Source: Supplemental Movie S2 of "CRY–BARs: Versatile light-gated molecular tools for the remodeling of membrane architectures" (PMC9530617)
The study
The authors build optogenetic proteins by fusing the blue-light photoreceptor Cry2, which self-associates in blue light, to the I-BAR domain of MTSS1, a domain that binds the lipid PIP2 in the plasma membrane. They test what these fusions do in HEK293T cells and in cultured mouse neurons.

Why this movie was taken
It gives a zoomed-in view of a cell edge, with a longer dark period after illumination than in an earlier movie. A live HEK293T cell expresses Cry2-mCh-IBAR (Cry2, the red fluorescent protein mCherry, then the I-BAR domain). The single greyscale panel is widefield fluorescence of mCherry, so brightness reports where the fusion protein is; there is no separate membrane or actin marker. One image every 30 s for 46 min; the clock is printed as min:sec. Blue light: none from 0:00 to 5:00, a 50 ms pulse every 30 s from 5:30 to 16:00, none from 16:30 to 46:00. Scale bar 10 µm.

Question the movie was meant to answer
Do the distribution of the fusion protein and the shape and movement of the cell edge differ before, during and after blue light, and if so how and when?

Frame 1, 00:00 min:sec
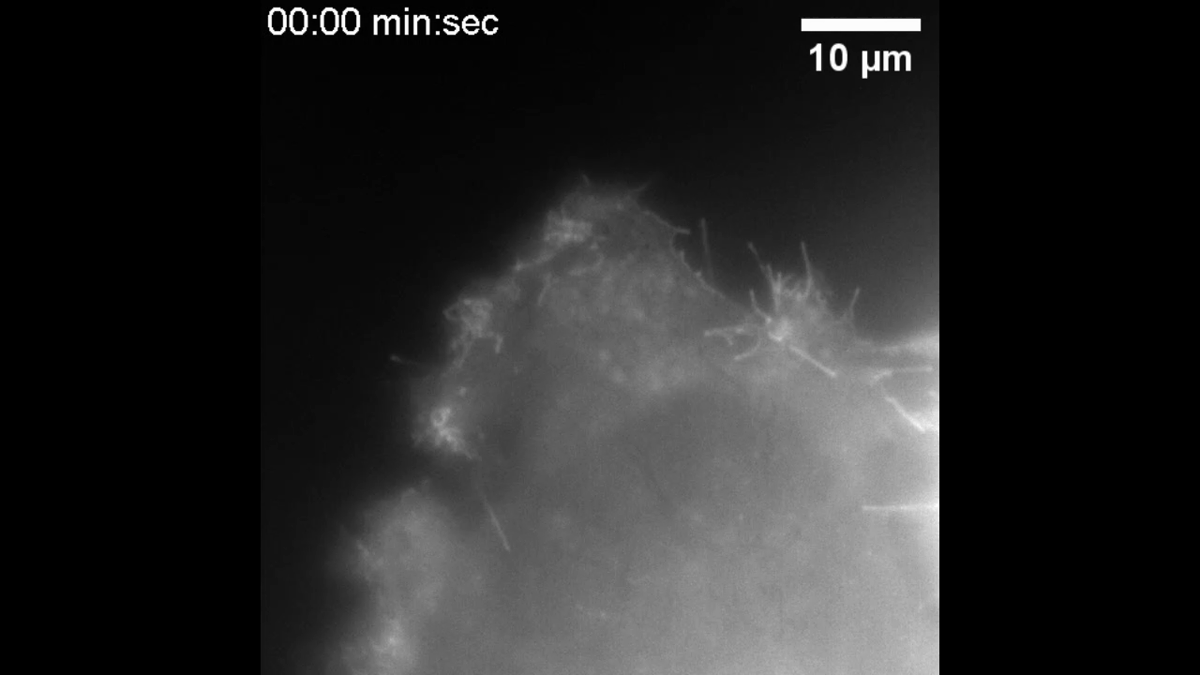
The HEK293T cell carries a fusion protein that can bind its plasma membrane through the MTSS1 I-BAR domain. This domain is a curved, positively charged dimer whose convex face binds PIP2 on the inner leaflet. In other work, I-BAR domains favour membrane bulging away from the cytoplasm, so they line filopodia from inside and, when overexpressed, can produce filopodia-like tubes. Cry2 adds the switch: blue light makes it self-associate, and in the dark it reverts over minutes. Clustering should make I-BAR binding multivalent, so the experiment asks whether this redistributes the protein on the membrane and changes how the edge protrudes or retracts, and whether darkness undoes it.

No blue light has been given yet, but the fusion already marks membrane structures. It lines thin, fairly straight processes, several about 3–5 µm long, radiating from a tuft on the free edge, and is enriched in convoluted folds along the opposite flank. Some processes lie over the cell body, probably on its upper or lower surface. Much of the protein remains diffuse, as a cytosolic pool plus evenly spread membrane protein would look; cell thickness adds to this haze. Basal I-BAR binding probably explains the decorated processes, though folded membrane also looks brighter without enrichment. One frame cannot show whether the edge is moving.

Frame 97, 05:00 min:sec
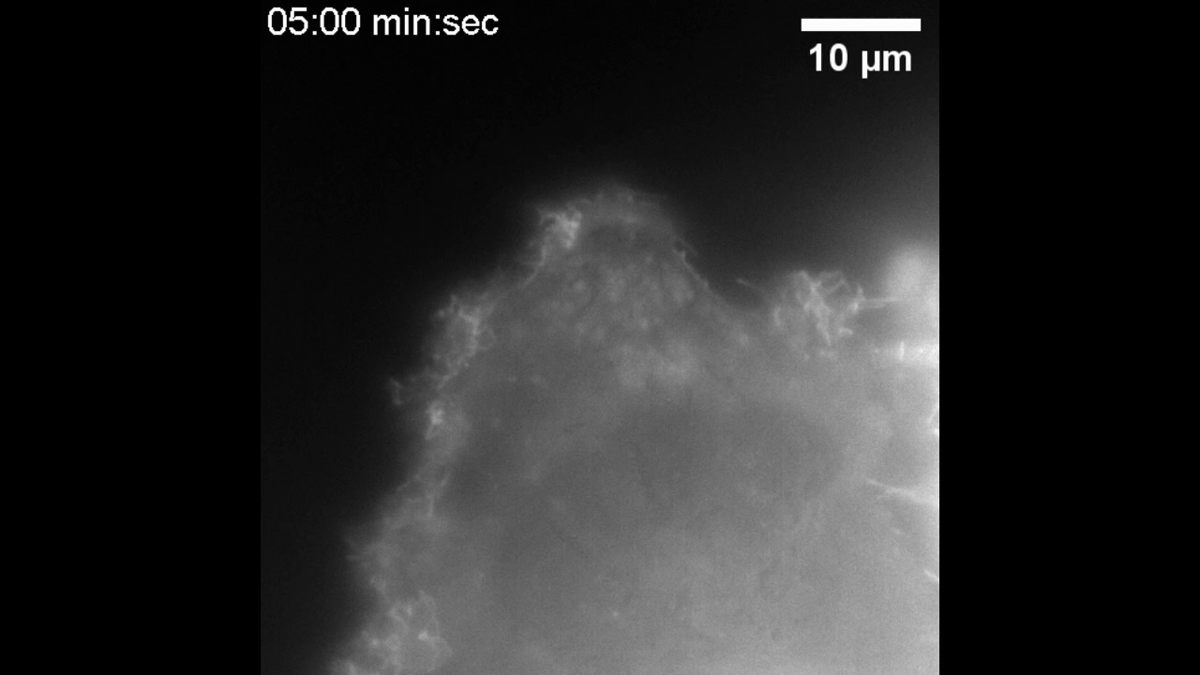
Before any blue light, the cell remodels its edge within minutes, so this motion is the baseline for judging the light response. The tuft's long, straight processes shorten, disappear or give way to shorter ones, leaving a compact tangle of short folds by about 4 min. A process over the cell body, roughly 7 µm long, is down to a stub by 2:30 and gone by 5:00; it may have retracted or tilted out of focus. On the opposite flank, a thin labelled strand bridges the mouth of the notch between two lobes at 2:00, enclosing a dark pocket about 4–5 µm wide that fills with membrane by 3:30–4:00. The notch then closes over with folds, while the cell's overall outline barely moves.

Ongoing actin assembly, disassembly and retrograde flow probably drive this turnover, with the fusion following the membrane through basal PIP2 binding, though actin is not labelled. The bridged notch shows that the resting edge can already enclose spaces. The cytoplasm shows no clear build-up of bright clusters, as expected with Cry2 in its dark state. The blurred bulge newly beside the tuft could be a ruffle or bleb, from this cell or a neighbour.

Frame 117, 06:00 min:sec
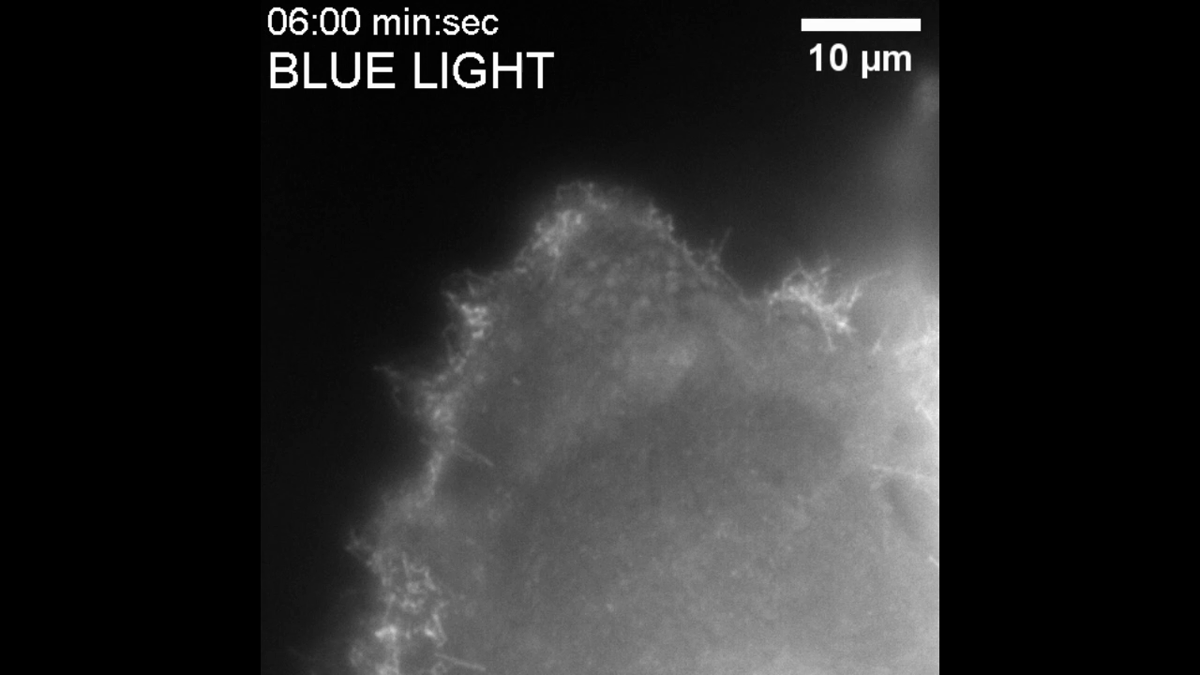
Blue light has begun, and the fusion appears to shift from the diffuse pool onto the plasma membrane within the first two pulses. By 6:00 the folds along the flank and the tuft are brighter and more beaded, the cell interior is dimmer, and fine puncta speckle the cell body. This fits Cry2 self-association, which takes seconds to tens of seconds in other work: joining I-BAR dimers into oligomers would raise their avidity for PIP2, so membrane-bound protein stays bound and draws down the cytosolic pool. A focus shift probably contributes, because the margin already looks crisper at 5:30.

The edge's shape has changed less decisively. Short spikes rise from the margin beside the tuft, and a straight process of about 3 µm extends inward from the flank by 5:30 and persists, but processes also came and went in the dark. The slight inward shifts along the flank are likewise too small to attribute to light.

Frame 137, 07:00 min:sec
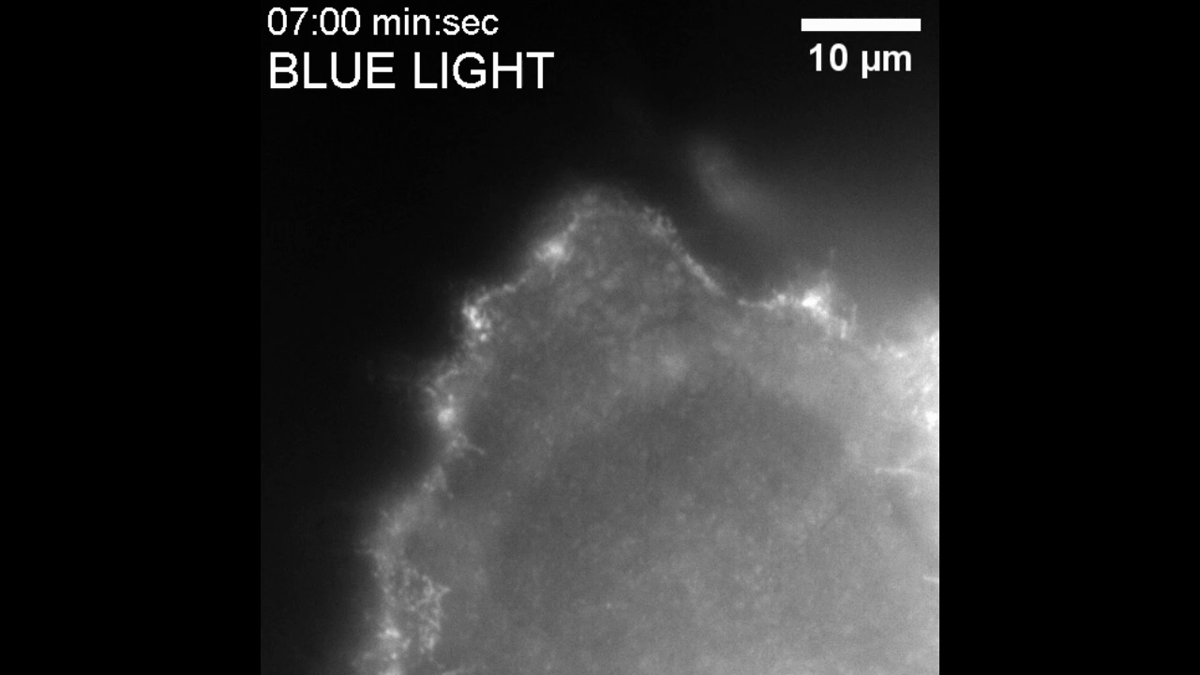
The cell edge is now condensing and drawing in, the first shape change since illumination that looks coordinated rather than like dark-period turnover. Between 6:00 and 7:00 the tuft's branched processes shorten into a bright knot, the spikes beside it disappear by 6:30, and the adjoining margin becomes a smoother, strongly labelled line. On the opposite flank, small lobes pull in by about 1–2 µm, folds gather into bright patches, and the inward process shrinks to a stub.

Cry2 oligomers probably crosslink I-BAR dimers on neighbouring membranes or stabilise them in dense patches, while actin support for the processes is lost or contraction pulls them back; actin and tension are not visible here. Folding more membrane into one spot would also raise brightness without further recruitment, and some processes may have left focus.

A blurred, finger-like structure sweeps roughly 20 µm past the margin in a minute, so it is probably a flexible protrusion above the focal plane; its origin and any link to light remain unclear.

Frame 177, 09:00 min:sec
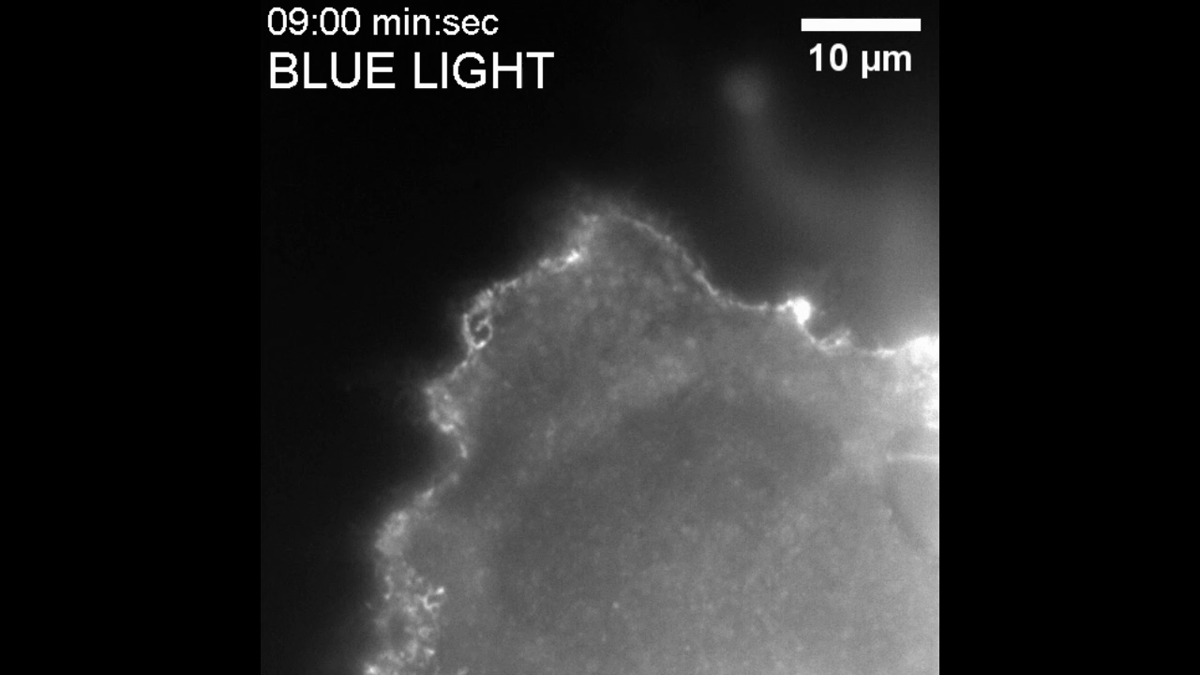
The cell edge goes on losing its fine processes, and the fusion gathers into a thin, nearly continuous line with a few dense patches. Short spikes still fringe the shoulder beside the tuft at 8:00, but by 9:00 that margin is smooth. The tuft, still spiky at 7:00, consolidates mostly after 8:00 into a rounded knot about 2 µm across. The labelled margin draws back about 1–2 µm at the apex and beyond the knot, leaving a faint fringe outside the apex that could be retraction fibres or out-of-focus membrane.

On the flank, the inward stub disappears and beaded folds resolve into lines and a small loop, so clustered I-BAR domains are probably holding membranes together as processes collapse. The loop could be a curled fold or an engulfed pocket. Sharper focus may exaggerate the line, and one straight process over the cell body persists, so the loss is not universal. The blurred finger vanishes at 7:30–8:00 and returns, supporting a mobile structure out of focus.

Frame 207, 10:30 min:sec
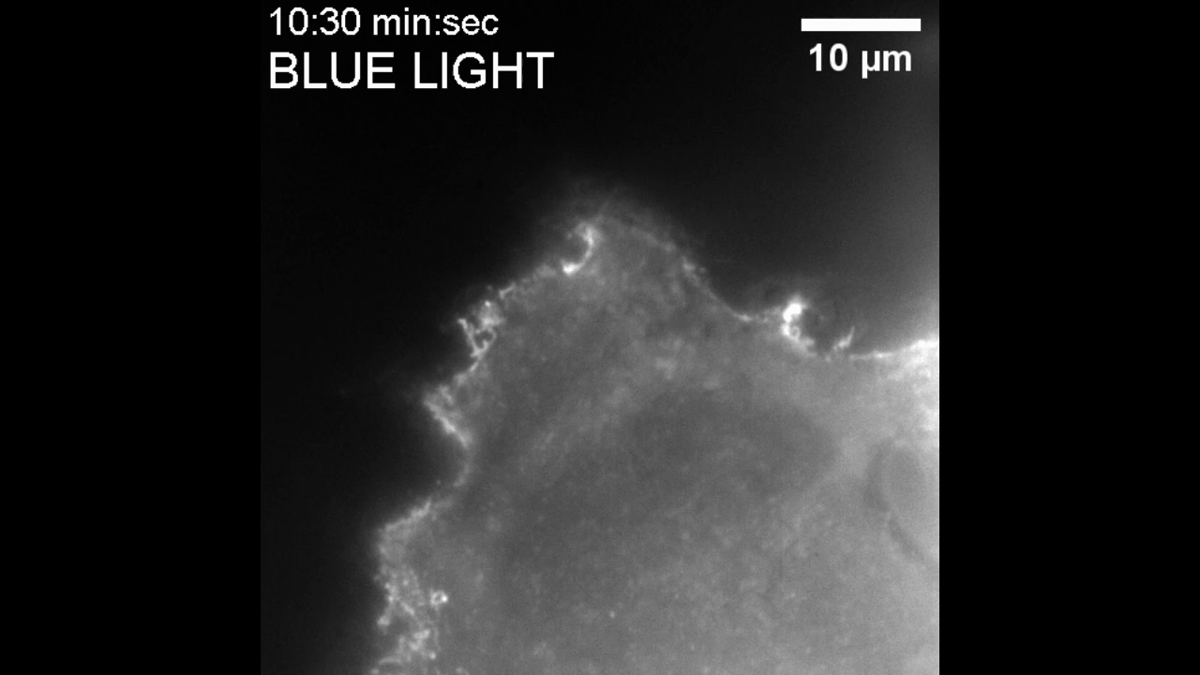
The cell edge keeps pulling in unevenly under continued blue light, and the dense fusion patches prove mobile rather than locked. The tuft's knot stretches by 9:30 and becomes a bright crescent lining a concave pocket by 10:00. The neighbouring margin recedes about 1 µm, leaving a spike roughly 2 µm long. The apex patch likewise extends into an outward-open crescent. Cortical tension may be drawing the edge inward between better-anchored points while oligomerised I-BAR stays on the membrane gathered there; cup-like folding could look the same.

On the flank, the loop opens into an angular mesh, so it was more likely a curled fold than a sealed pocket. Farther along, a hooked fold becomes a ring about 1 µm across, either a curled tubule or a vesicle. The process over the cell body fades and is gone by 10:30, though it may have left focus. The shoulder's line becomes fainter and patchier with new fuzz; defocus could explain this, so protein loss cannot be inferred.

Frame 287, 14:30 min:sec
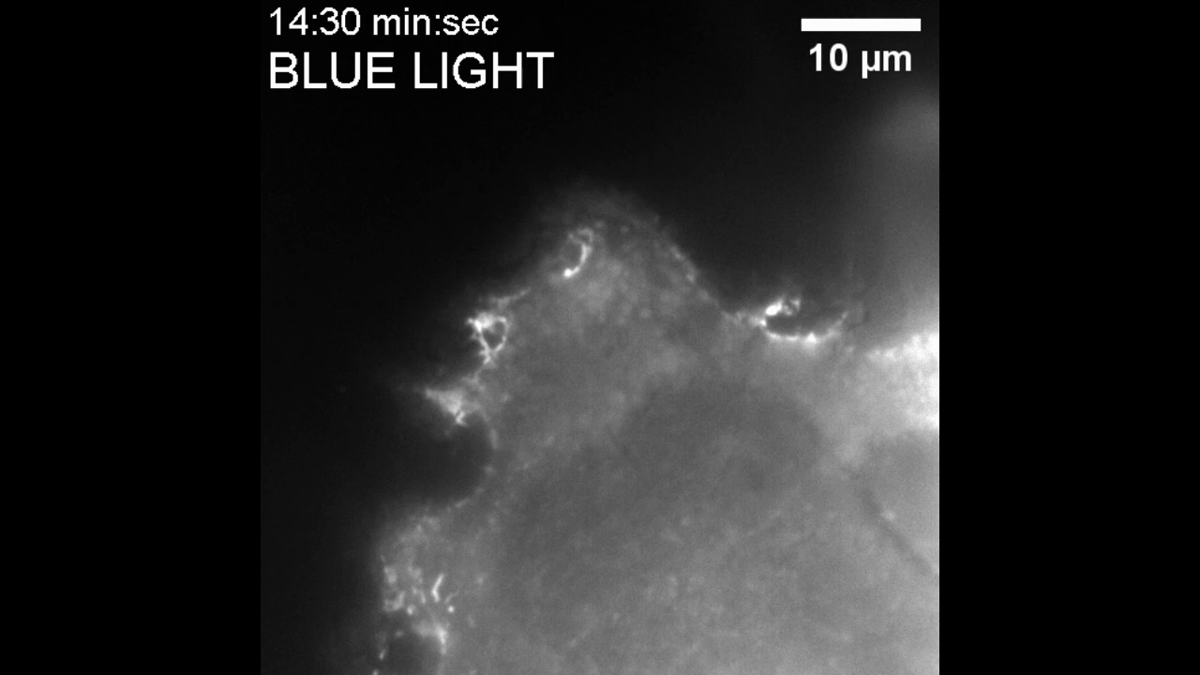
The cell edge now retracts between points that hold their place, turning gentle indentations into rounded bays. The notch between the flank lobes deepens by about 2 µm, mostly after 12:30, while the lobe beside it keeps its tip and sharpens into a wedge. A second bay opens farther along the flank by 14:30. Beside the tuft, the crescent and the neighbouring spike become one labelled arc lining a bay about 6 µm wide. Concave arcs between fixed points suggest cortical tension pulling against adhesions, though neither is labelled.

The fusion stays concentrated on folded membrane, but its folds keep reorganising. The angular mesh compacts by 12:30, then opens into a loop, and the apex crescent nearly closes. The 1 µm ring gives way to short rods by 13:00, so it was more likely a curled tubule than a vesicle. Short spikes reappear on the shoulder around 12:30–13:30, so blue light does not abolish protrusion. The beaded notch margin also shows that retracting membrane is not uniformly enriched.

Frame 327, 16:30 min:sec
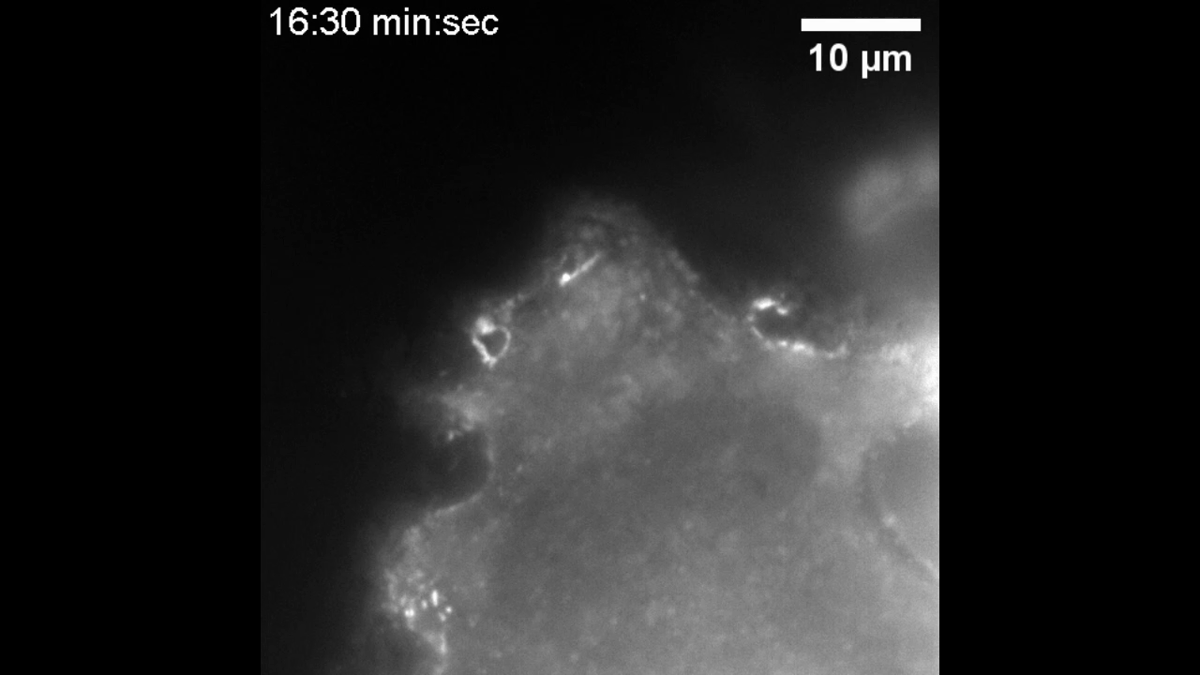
The cell's retraction has stalled by the time blue light ends: its outline, about a tenth smaller in area than before light, hardly changes from 14:30 to 16:30, and the main notch barely deepens. The fusion stays on its folds, but the brightest margin structures lose about a sixth of their contrast, beginning before the pulses stop, so continued light does not keep adding to the patches; slight defocus may contribute. The on-screen light label is already gone at 16:00. In other work small Cry2 aggregates dissolve within about 10 min of darkness (PMC5601944), so many oligomers probably persist here.

The folds are becoming simpler. The apex crescent closes into a straight rod about 3–4 µm long by 16:00, probably two membrane faces zipping together or a fold turning edge-on. The flank loop loses its side spikes, mostly after 15:30, and rounds into a smooth ring, consistent with tension or oligomerised I-BAR smoothing the fold. Farther along, short rods give way to puncta.

The wedge-shaped lobe loses its sharp, labelled tip and blurs, so it is not permanently anchored, or its tip lifted out of focus. The outer arm of the second bay also disappears. The arc beside the tuft persists as a hook.

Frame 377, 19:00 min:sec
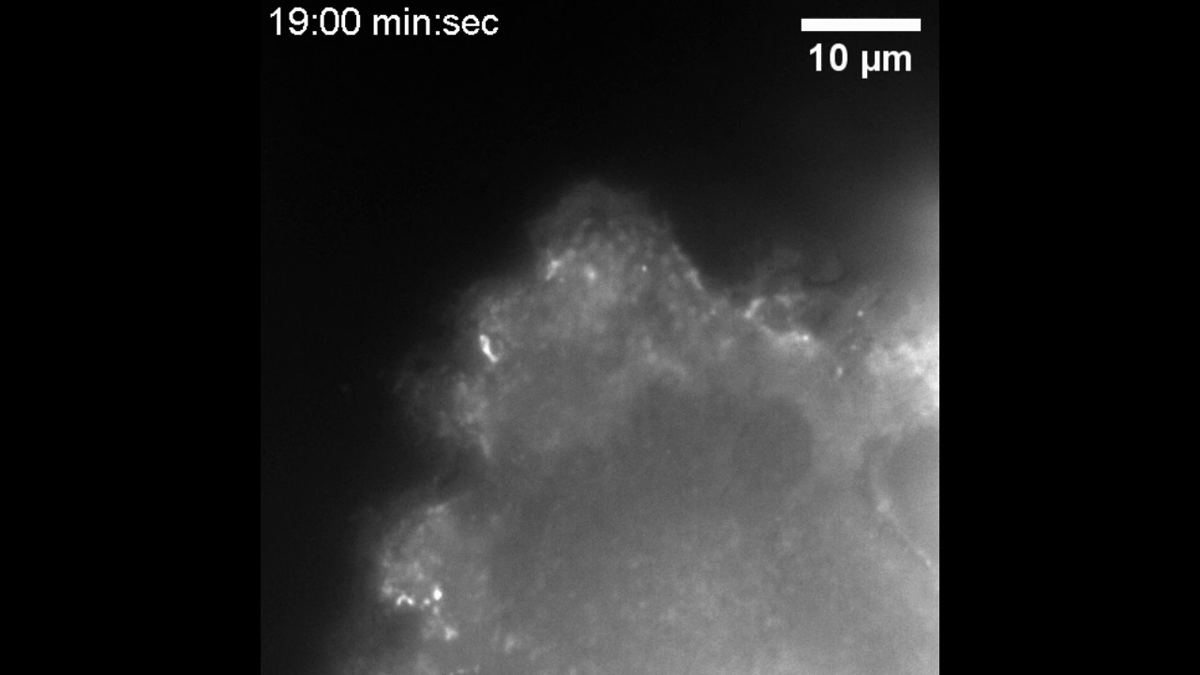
Within about 2 min of darkness, the cell starts spreading at its edge while the fusion's dense membrane patches break up, the reverse of the trend under light. A faint, thin veil appears beyond the arc beside the tuft by 17:30, reaches about 6 µm outward by 18:00, then folds back to about 3–4 µm by 19:00 with fine spikes. The apex also gains a dim fringe of about 1–2 µm, mostly by 19:00, and the cell's outlined area has grown by about 5% since 16:30. These sheets look like lamellipodia or ruffles, probably driven by renewed actin assembly, and they carry little fusion.

The arc splits into dimmer fragments, the apex rod breaks into puncta by 18:00, so any zipping was short-lived, and the flank ring collapses into a small comma. The main notch loses its labelled rim and partly fills with haze. Cry2 oligomers are probably starting to dissociate, weakening I-BAR's hold on the membrane; since other work finds that small Cry2 aggregates take up to about 10 min to dissolve (PMC5601944), a partial loss may be enough. Focus drift may contribute to the dimming, but not readily to the new veils. Bright puncta persist on the lower flank lobe, so recovery is incomplete.

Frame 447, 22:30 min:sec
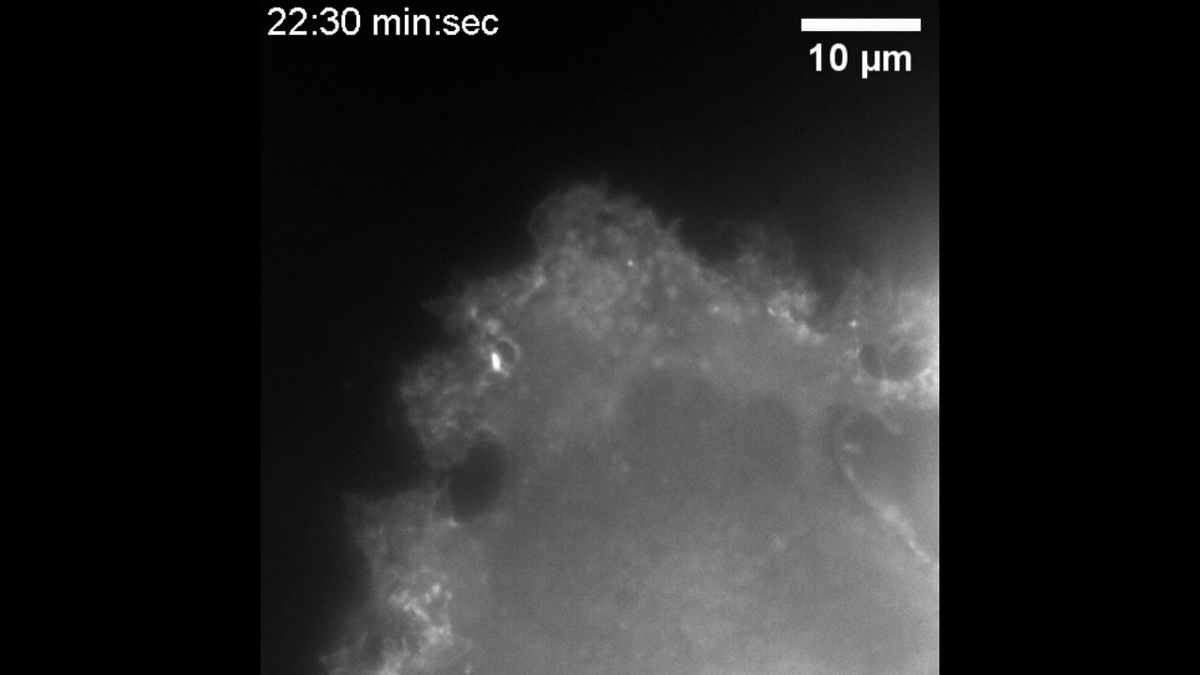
About 6 min into darkness, the cell is in a broad spreading phase, and much of the fusion's patchwork relaxes into a finer mesh. Ruffled, spiky membrane fills the arc-lined bay beside the tuft, mostly between 20:00 and 20:30, leaving a granular cluster of folds by 22:30. The lower flank lobe advances about 2–3 µm, and its bright puncta disperse into fine folds after 21:00. Declining Cry2 oligomers probably free membrane and let actin-driven protrusion resume. A bright rod near the upper flank persists beside a new small ring, so not every dense structure has dissolved.

The two flank lobes bridge the notch's mouth by about 20:30, and the dark space behind grows from roughly 3 µm to an oval about 5 × 7 µm. A similar compartment appears by 22:30 next to the bright neighbouring region. Converging ruffles have probably walled off these spaces, as can happen in macropinocytosis; a smaller pocket was bridged in the same notch before light, so enclosing one does not need light. Widefield cannot show whether they have sealed or are still gaps open above or below.

